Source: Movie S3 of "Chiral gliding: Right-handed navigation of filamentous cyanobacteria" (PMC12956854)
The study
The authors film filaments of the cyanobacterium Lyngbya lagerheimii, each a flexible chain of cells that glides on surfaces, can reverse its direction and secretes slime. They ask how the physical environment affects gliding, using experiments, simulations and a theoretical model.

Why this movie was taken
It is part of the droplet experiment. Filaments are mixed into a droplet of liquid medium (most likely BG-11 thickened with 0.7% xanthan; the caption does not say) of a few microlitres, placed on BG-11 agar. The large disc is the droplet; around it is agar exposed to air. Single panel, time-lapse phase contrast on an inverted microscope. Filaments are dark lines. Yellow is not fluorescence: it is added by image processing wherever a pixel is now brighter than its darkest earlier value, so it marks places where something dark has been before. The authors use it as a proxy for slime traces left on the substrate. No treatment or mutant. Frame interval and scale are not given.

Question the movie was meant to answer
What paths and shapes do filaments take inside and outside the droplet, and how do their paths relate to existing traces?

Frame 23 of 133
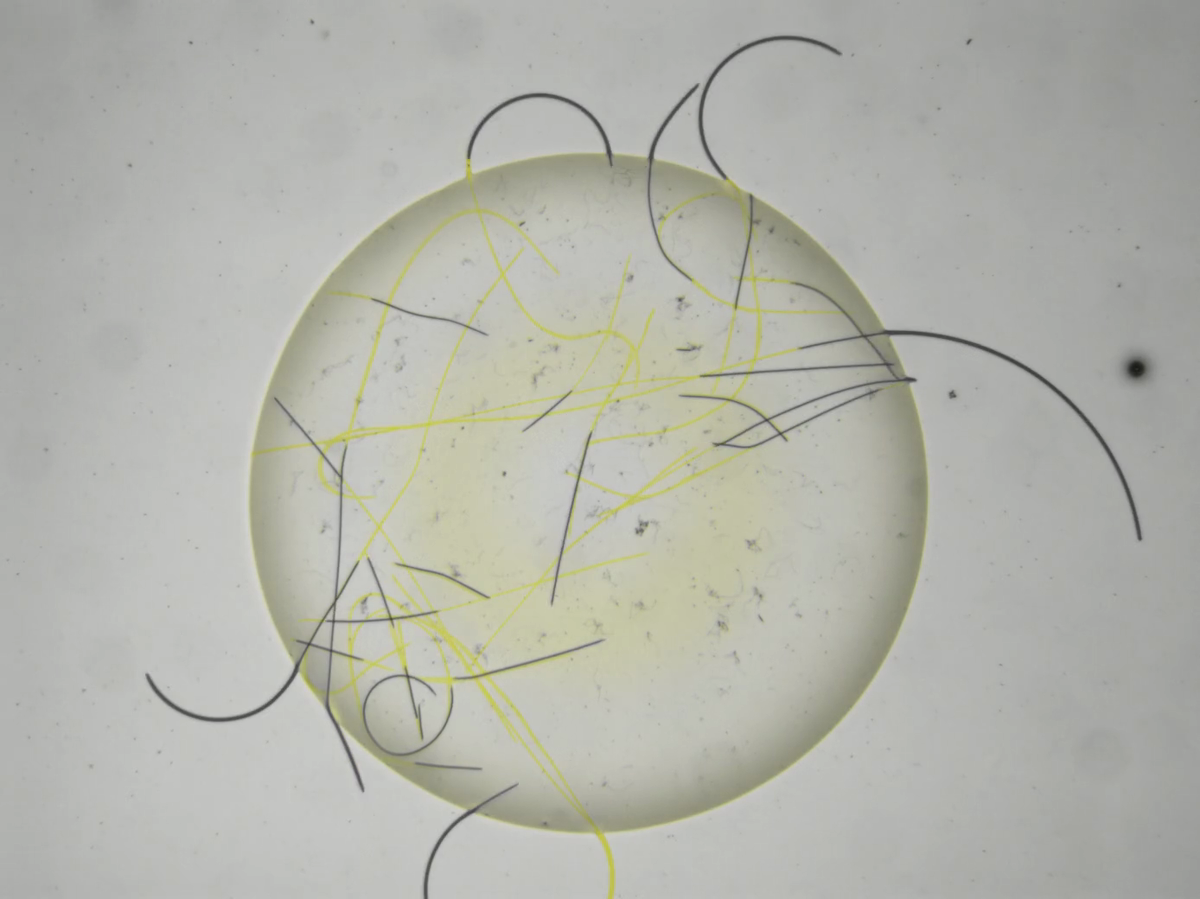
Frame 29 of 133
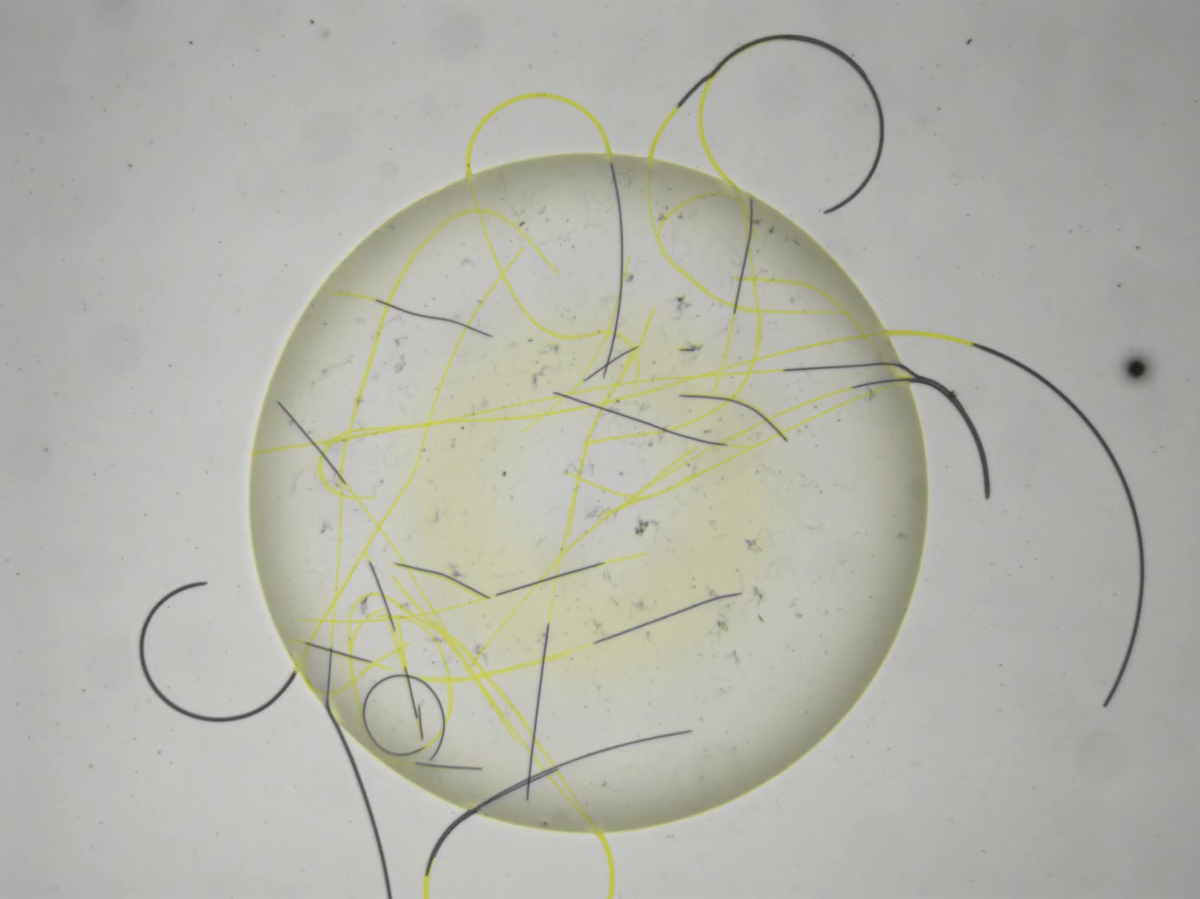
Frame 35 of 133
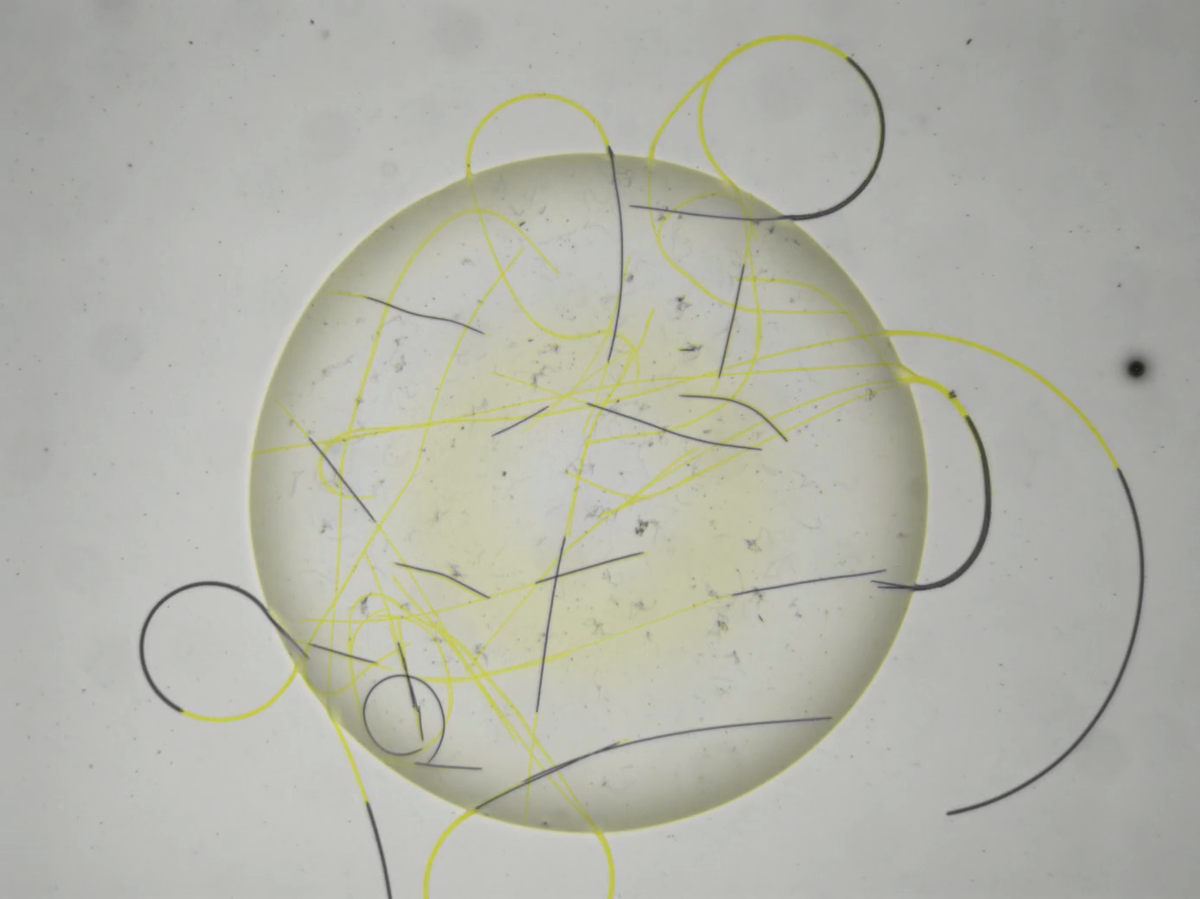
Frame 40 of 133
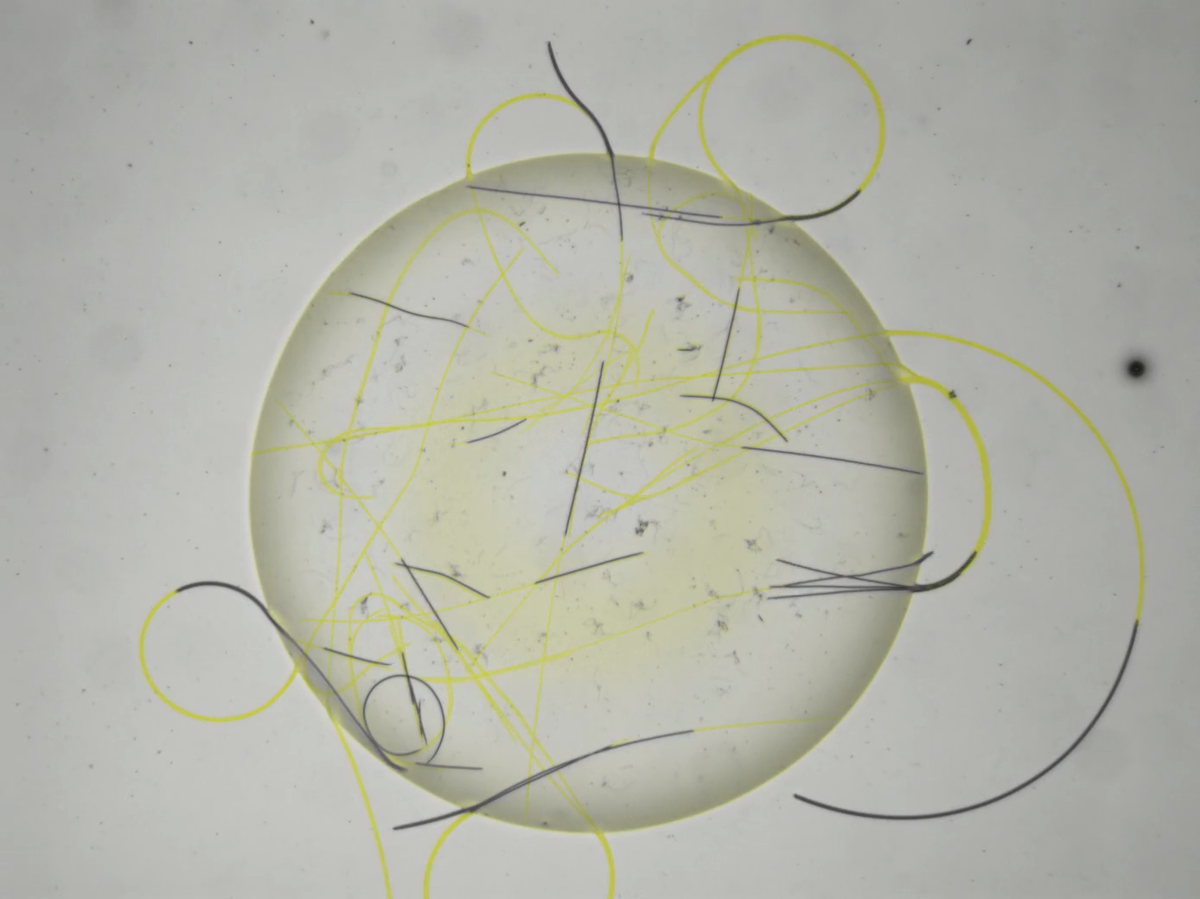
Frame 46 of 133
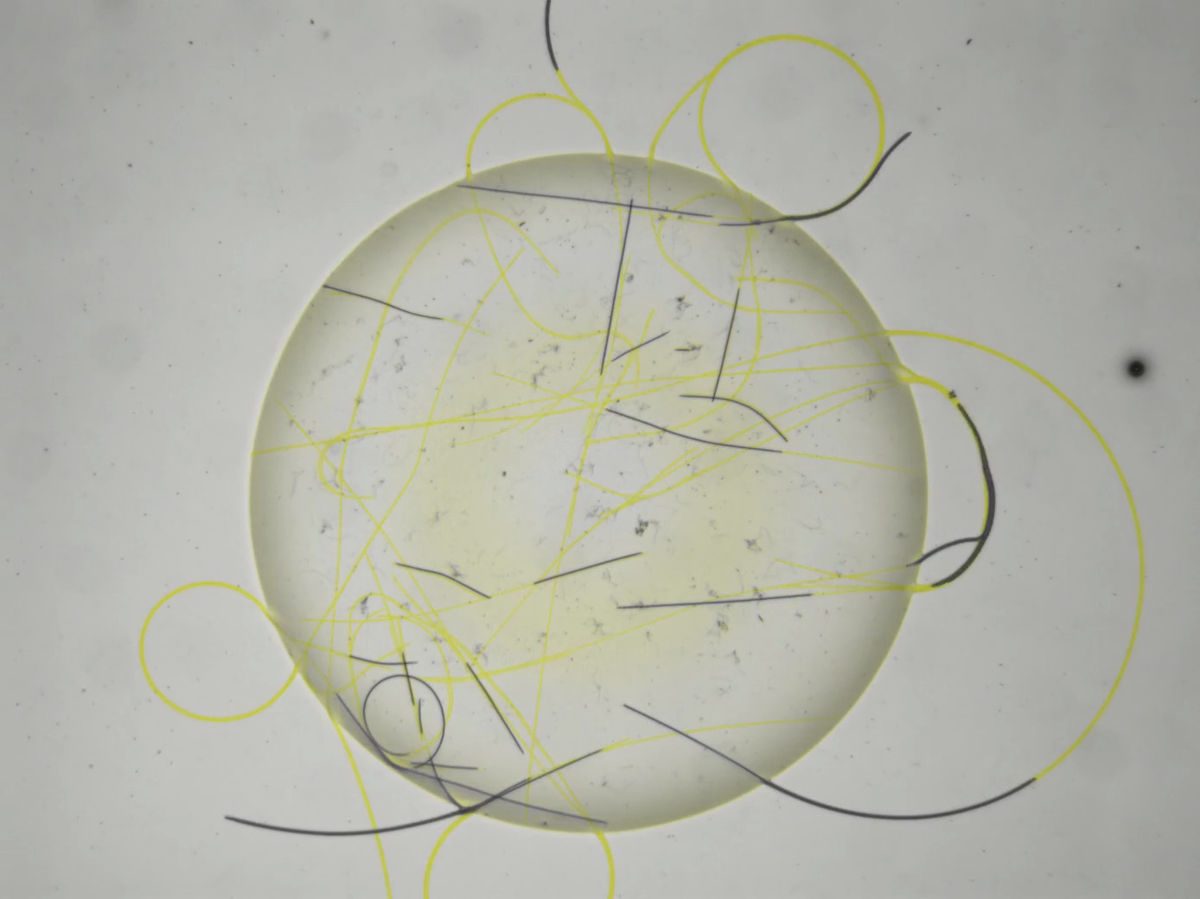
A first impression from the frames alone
A short filament oscillates in mid-droplet with a roughly regular period and no edge contact. Seen: this short filament glides back and forth along nearly one line, covering about one to two and a half body lengths. Far-left turning points fall near frames 38, 61, 80, 97, 117 and 129, and far-right ones near 27, 47, 71, 91, 110 and 125, so a cycle takes about 20 frames. It never reaches the margin and other filaments are only sometimes near. Its excursions shrink after about frame 90, while the right-hand turning place stays almost fixed. The notes described it only as short and nearly still. Inference: this is the movie's cleanest evidence for an internally timed reversal. The fixed right-hand turning place could instead mean a local obstacle, debris or a slime feature triggers that turn.

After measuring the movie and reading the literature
Short filament shuttles between two mid-droplet turning places
One short cyanobacterial filament glides back and forth in the middle of a droplet without touching its edge, turning 12 times at roughly, but not strictly, regular intervals, and whether a clock, a place or chance sets the turns cannot be settled from this one filament.

A short filament of Lyngbya, about 62 pixels long, does shuttle back and forth in the upper middle of the droplet, far from the contact line. I located it in every frame from 10 to 133 and found 12 turns, all within about one frame of those the first reader listed. The same track lies on a dark filament in every frame of the unprocessed Movie S2, the same recording. Trace processing, drift and repeated frames do not explain it.

What cannot be settled is what sets the turns. There is one filament with 11 complete runs, and slime was not imaged.

On timing, the filament is more regular than simple random reversal: velocity is correlated at 20 frames and run durations have a coefficient of variation of 0.38. That evidence is modest. Allowing a three-frame minimum run, the probability is about 0.05 for the durations and 0.016 for the velocity peak.

On space, 6 of 6 runs before frame 91 cover 150-188 pixels and 5 of 5 afterwards cover 64-79. The six right turns nearly share a place, while the left turns jump inward once, by about 100 pixels, close to an overlap with a crossing filament at frames 88-94. The 20-frame rhythm is then almost gone. I therefore lean (about 45%) to shuttling on a locally bounded path. Three results count against this. The split was chosen after seeing the data, and without it distance is no more regular than time. Nothing visible lies ahead at 2 of 6 right turns and all 6 left turns. The early left turns lie on different lines, and the later left place had earlier been passed freely. Tracking is also weakest around frame 91.

Two other filaments give limited help. A longer one in the same droplet turns near the edges about every 17-19 frames, so spatial bounds can accompany a very regular cycle, though it later stops mid-field. An isolated filament in Movie S1 reverses at irregular intervals of 25, 4, 11 and 8 frames. Movies S4, S5 and S9 were not tracked.

The source paper says droplet filaments occasionally change direction; the passages, Figs 1-2 and supplement I read do not time this. The behaviour is of a known kind. Nearest is Fluctiforma, which shuttles on tracks and reverses at track ends or consistent places; Phormidium moves back and forth every 5-10 minutes. What is left as new is one filament's timing and a single step in its range. Imaging slime and tracking many isolated short filaments would decide.

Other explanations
Memoryless reversal plus refractory period, about 23%. For: P about 0.04-0.05 for interval CV is borderline; S1 irregular in 1 of 1. Against: velocity peak P about 0.015 even with a 3-frame minimum; reused right turning place.

Internal timer, about 20%. For: velocity peak at lag 20, CV 0.38 over 11 runs; over the whole track duration is no less regular than distance. Against: the 20-frame peak is almost lost after frame 91 when travel shortens; S1 irregular.

Contact with visible obstacles alone, about 11%. For: 4 of 6 right turns. Against: 2 of 6 right and 6 of 6 left turns have nothing visible ahead.

Artefact, about 1%. Drift <=0.3 px, every frame differs, position confirmed on raw S2.

Comparator: one longer filament (about 166 px) in the same droplet turns at 30, 66, 100 (lower tip y 807-813) and 48, 83, 119 (upper tip y 183 in 3 of 3), about every 17-19 frames, close to the droplet edge as read by eye. It stops mid-field at frames 130-133, so it is not always edge-set.

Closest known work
Nearest: PMC12286601 (opened at passages), Fluctiforma draycotensis under agar: lone filaments shuttle on tracks and reverse at track ends; reversals away from ends occur 'usually at a consistent location'; the shortest filaments/tracks reverse most often. Same: shuttling, reused turning places. Differs: species, under agar not in a droplet, tracks visible there.
PMC4284469 (opened at passages), Phormidium sp. KS on agar: filaments continuously move back and forth with a period of 5-10 min. Same: roughly periodic back-and-forth of short filaments. Differs: species, agar surface.
PMC11499643 (opened at passages): modelled and observed reversal at light boundaries; not an interior rhythm.
PMC12956854 (source): direction changes in the droplet, no timing.
Left as new: only the measured timing and range of one L. lagerheimii filament and its single step in range.

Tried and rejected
A frame-to-frame tracker slipped onto a neighbour after frame 89 and was replaced by a global path search. Gradual shrinkage of excursions rejected: one step after frame 91. A rhythm common to the droplet not supported: in sampled frames the curved filament at right stays still and another interior filament rests over 80-106, then moves; the long filament cycles in about 35 frames, not 20. Not done: null for the frame-91 split, tracking of other interior filaments, tracking in S4, S5 and S9.

